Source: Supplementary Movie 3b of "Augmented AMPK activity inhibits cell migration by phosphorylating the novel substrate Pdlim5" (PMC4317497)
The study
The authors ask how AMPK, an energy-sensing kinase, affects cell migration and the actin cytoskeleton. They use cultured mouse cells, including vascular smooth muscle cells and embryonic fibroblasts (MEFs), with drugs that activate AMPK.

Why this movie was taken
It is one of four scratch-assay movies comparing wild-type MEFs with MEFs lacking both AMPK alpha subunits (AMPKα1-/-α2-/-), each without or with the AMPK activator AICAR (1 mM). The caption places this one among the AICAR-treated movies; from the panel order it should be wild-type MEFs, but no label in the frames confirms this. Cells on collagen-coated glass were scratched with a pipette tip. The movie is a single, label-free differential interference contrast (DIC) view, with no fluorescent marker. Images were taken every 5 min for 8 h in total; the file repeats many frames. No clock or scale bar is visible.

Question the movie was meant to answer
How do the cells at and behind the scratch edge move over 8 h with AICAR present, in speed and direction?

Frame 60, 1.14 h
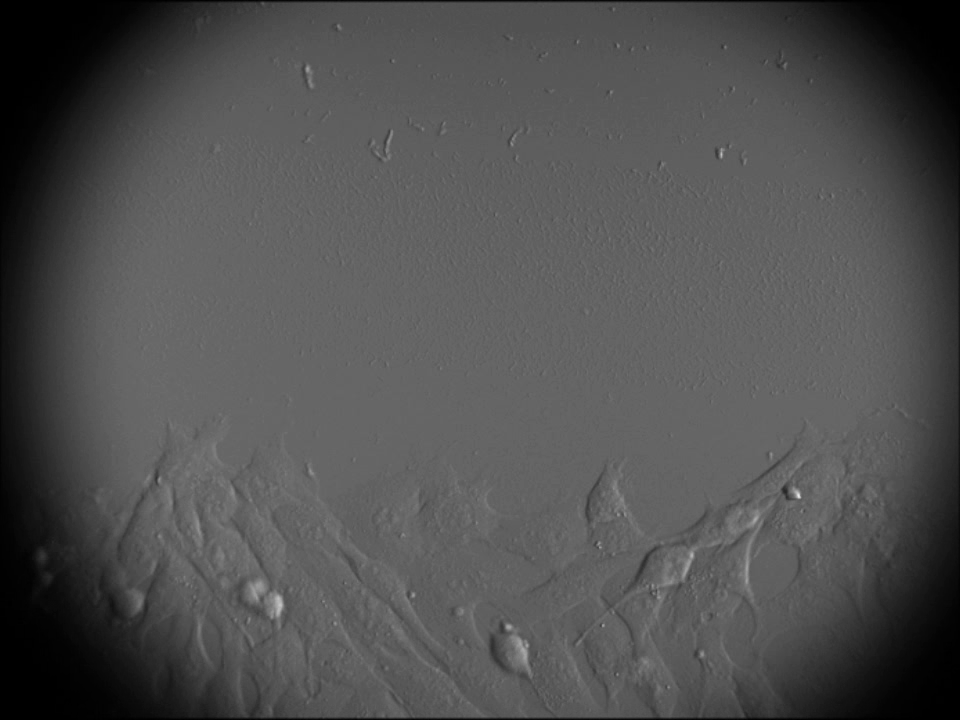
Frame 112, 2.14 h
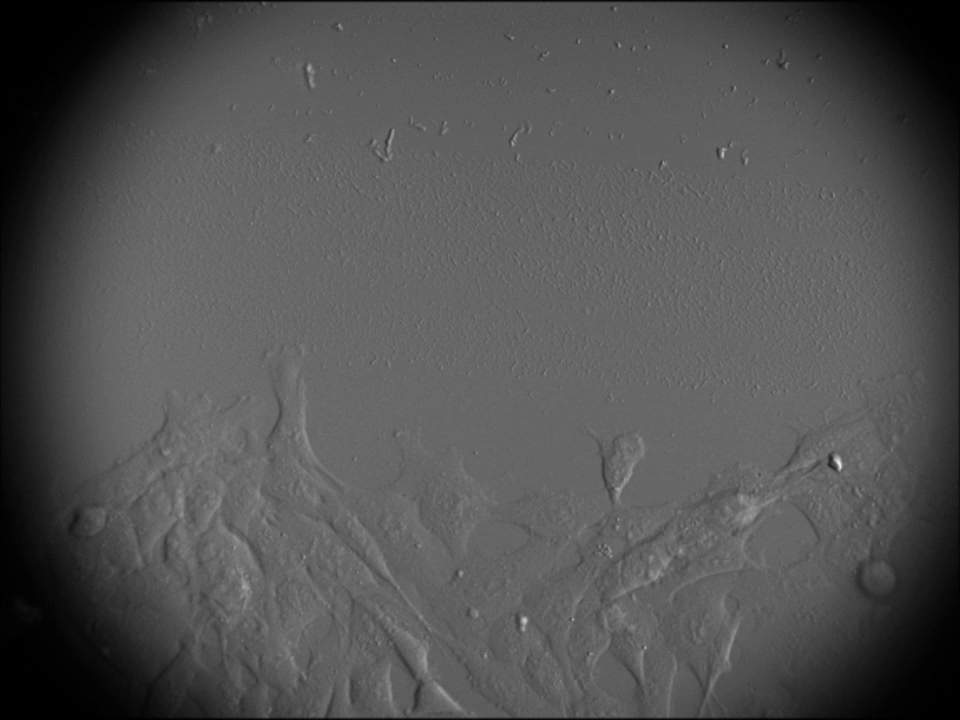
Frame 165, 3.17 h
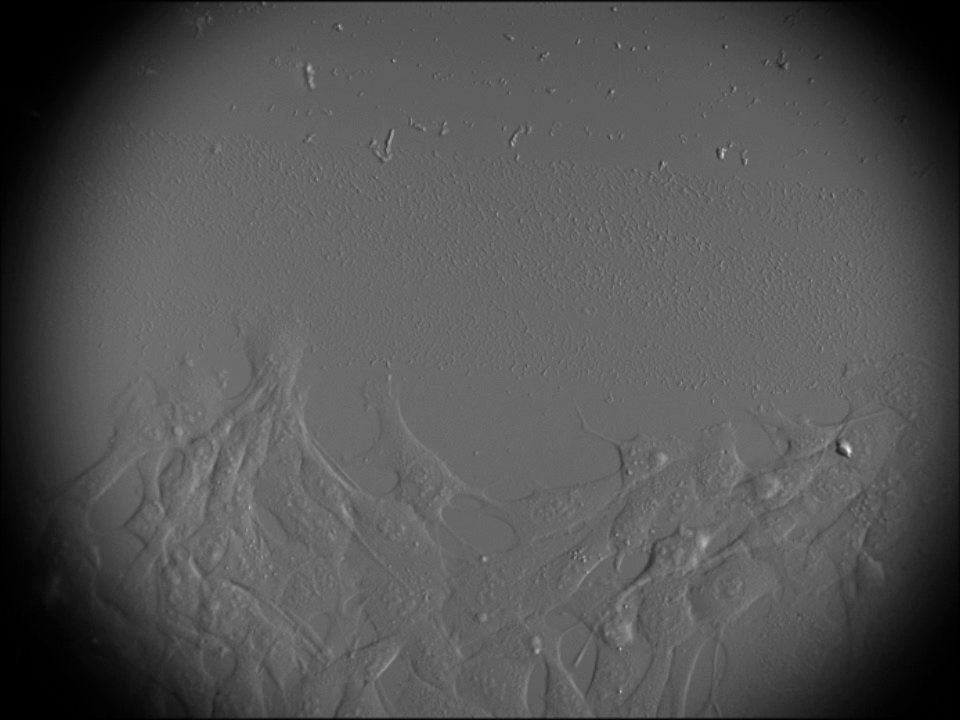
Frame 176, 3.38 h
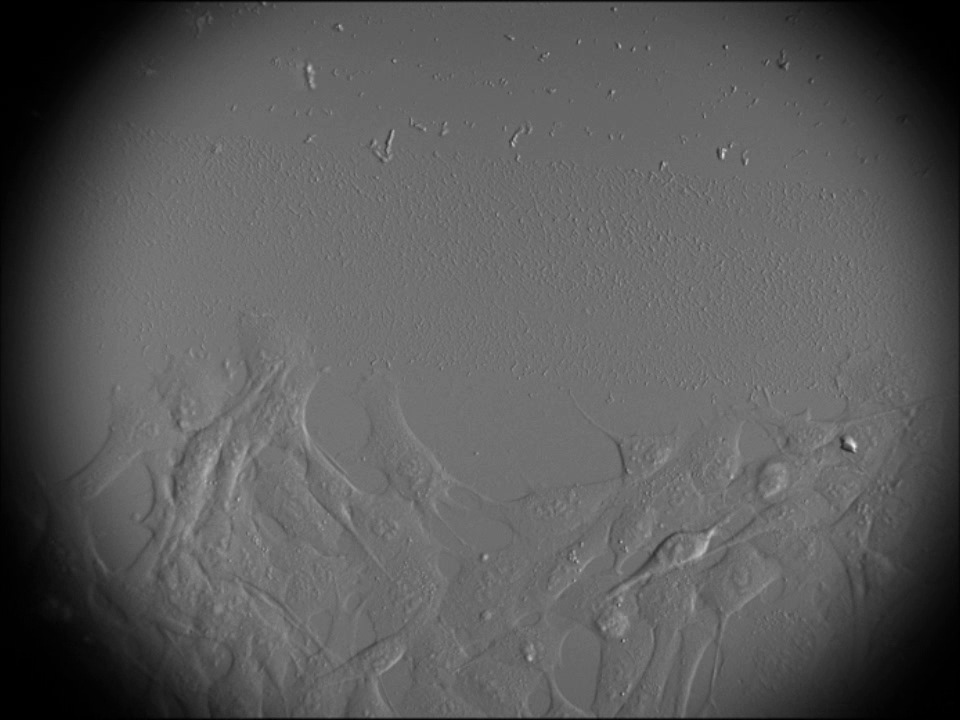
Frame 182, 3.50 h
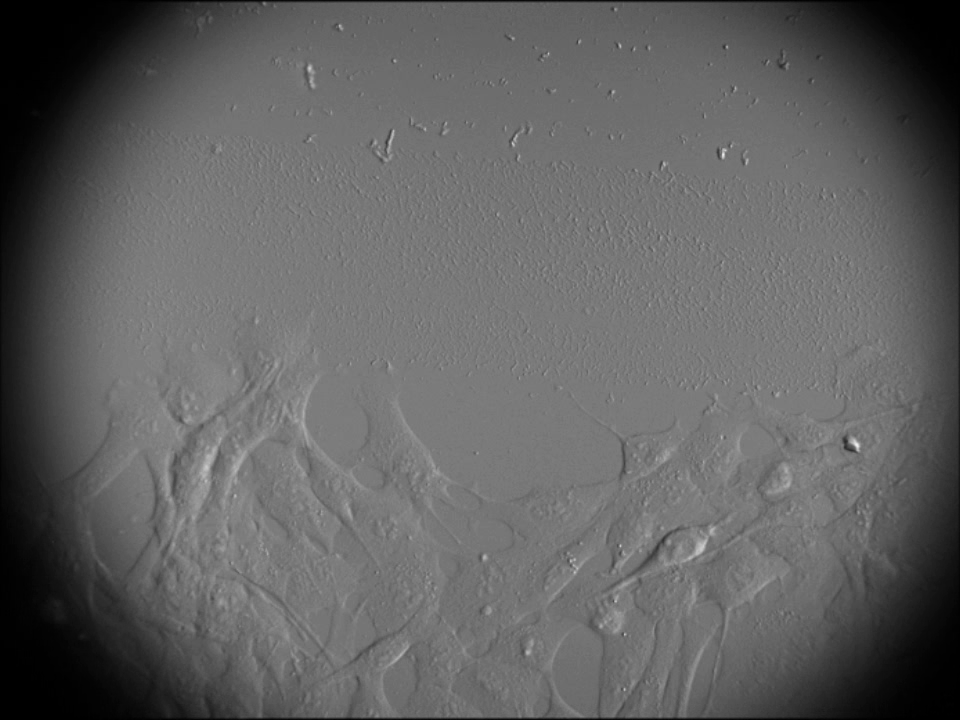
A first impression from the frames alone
Sister cells repeatedly respread at different times. Seen: in several pairs one daughter flattens while its sister stays raised: about 1.14 h, 4.6-5.5 h (flat by about 5.1 h versus about 5.5 h), 6.76-7.2 h, and the pairs after 7.44 and 7.59 h. Recurrence across sites makes one accidental delay less likely. Inference: the faster sister may keep more retraction fibres or neighbour contacts, or sisters may inherit adhesion components unequally. The movie cannot say whether AICAR or AMPK affects this, and the notes do not test what predicts the slower sister.

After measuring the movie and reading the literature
Some sister cells flatten minutes apart after division
In 10 of 23 timed mouse fibroblast divisions, one daughter flattened onto the glass at least one image (5 to 7 minutes) before the other, but this occurred in movies with and without the drug, and timed sisters differed no more than unrelated daughters did.

When an adherent cell divides it rounds up, splits, and the two daughters flatten again. The first reader noticed that in this AICAR-treated scratch movie one daughter repeatedly flattens before its sister. That is partly right; the cause is untested.

Two of five cited episodes show it plainly: at 4.6 h behind the right front one sister is flat by about 5.0 h and the other by about 5.5 h, and at 6.76 h the lower sister flattens before the upper. The pair near 7.44 h lags by about one image. Two citations fail: the 1.14 h pair stays raised together and then cannot be followed, and in the pair after 7.59 h neither daughter flattens. The file has only about 72 distinct images, so one image is 5-7 min.

I timed flattening from DIC relief in hand-placed discs, with position jitter, in this movie and its three companions. The median lag reached one image in 10 of 23 timed pairs: 5/7 here and 1/3, 2/8 and 2/5 in movies 3a, 3c and 3d. Only 6 of 23 exceed one image over the whole jitter range, 3 of them here. By panel order the companions include untreated and AMPK-null cells, so the behaviour is not a marker of the treatment.

The main test compares sisters with unrelated daughters. Mean sister lag was 1.15 images against 1.44 after shuffling daughters within movies (P=0.049), and sisters' times correlate (r about 0.5). In the main movie alone the values are 1.59 and 1.49. So timed sisters are not more different than unrelated daughters. This is borderline: P ranged from 0.002 to 0.062 with settings, and five untimed pairs, at least two of them clearly lagging (a5, a7), were left out, which favours similarity. Unequal inheritance is not needed, but not excluded. The slower sister had higher relief at the split in 8 of 10 pairs, a partly circular measure.

Lags were longer here than in the other movies (1.59 against 0.95), and no main-movie pair lagged under half an image. With P=0.063, unblinded placement and one movie per condition, this is only a hint.

The paper does not discuss division; Fig. 4 shows migration paths, speed, directionality, blots and fixed staining. Uneven daughter respreading is known in MCF10A cells, rare in controls and frequent after Ras activation (PMC7614879); uneven adhesion in dividing HeLa cells is known too (PMC4949487). What remains new is a mild example in mouse fibroblasts, of low interest.

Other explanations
1. Local geometry (retained tail, mother footprint or neighbour contact favours one sister): about 50% as part of the cause, overlapping the best explanation. For: in E, b2, d4 and c7 one sister seems to keep a tail or touch a different surface. Against: never scored systematically.
2. Spindle tilt, one daughter landing higher: about 35% as part of the cause. For: b8 out of focus; tilt linked to uneven respreading after Ras activation (PMC7614879). Against: single-plane DIC cannot measure height; one example only.
3. AICAR/AMPK increases sister lag: about 8%. For: 1.59 steps (n=7) against 0.95 (n=16). Against: one-sided permutation P=0.063 with pairs as units; unblinded; one movie per condition; large lags in the other movies (b5 2.3, d4 2.6, c7 2.5), and untimed a5 and a7 in movie 3a would raise the comparison value.
4. Unequal inheritance of adhesion components: under 10%; untestable here. The finding that sisters are no more different than unrelated daughters speaks against a strong effect but does not exclude it.
5. Artefact of repeated frames, focus or illumination: explains sub-step lags but not those of 2-3 steps (B, D), whose sisters lie in the same images (under 10%).

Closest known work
Nearest: PMC7614879 (Ganguli et al. 2023), passages opened. Same: label-free imaging at 5-min intervals; two daughters respread at different rates and the difference later resolves. Differs: human MCF10A cells; asymmetry scored as area ratio of at least 2, in 37% of Ras-activated and 2.5% of control divisions; linked to spindle misalignment and lost adhesion; the passages opened do not concern AMPK. Left as new: only that lags of one to three images also occur in these MEF scratch movies, measured as time, not area ratio, so the frequencies cannot be compared.

PMC4949487 (2016), passages opened. Same: the two halves of a dividing cell can differ in focal adhesions and height; states that retraction fibres dictate daughter spreading. Differs: HeLa cells on high fibronectin, anaphase; in the passages opened, sister respreading time is not measured.

PMC10104879 seen as abstract only; integrin adhesion during mitosis, not sister lag.

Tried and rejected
Automatic relief tracking drifted onto neighbours and debris; its numbers were discarded. Pair A (1.14 h) was dropped because the bodies cannot be followed, G (7.59 h) because it never flattens. a1, a5, a6, a7 and d2 could not be timed reliably (censored or unstable crossing); this removes at least two lagging pairs (a5, a7). c1 is kept despite jitter of 0.9-5.3 steps, and a4's jitter range crosses zero. c5 was not measured because one sister leaves the crop. Thresholds 0.08-0.12 and radii 14-18 all gave sister lag below shuffled lag, P 0.002-0.062. An AICAR effect was tested and not established. Not run: blinded rescoring, survival analysis of censored pairs, scoring of tails, neighbours or daughter size.

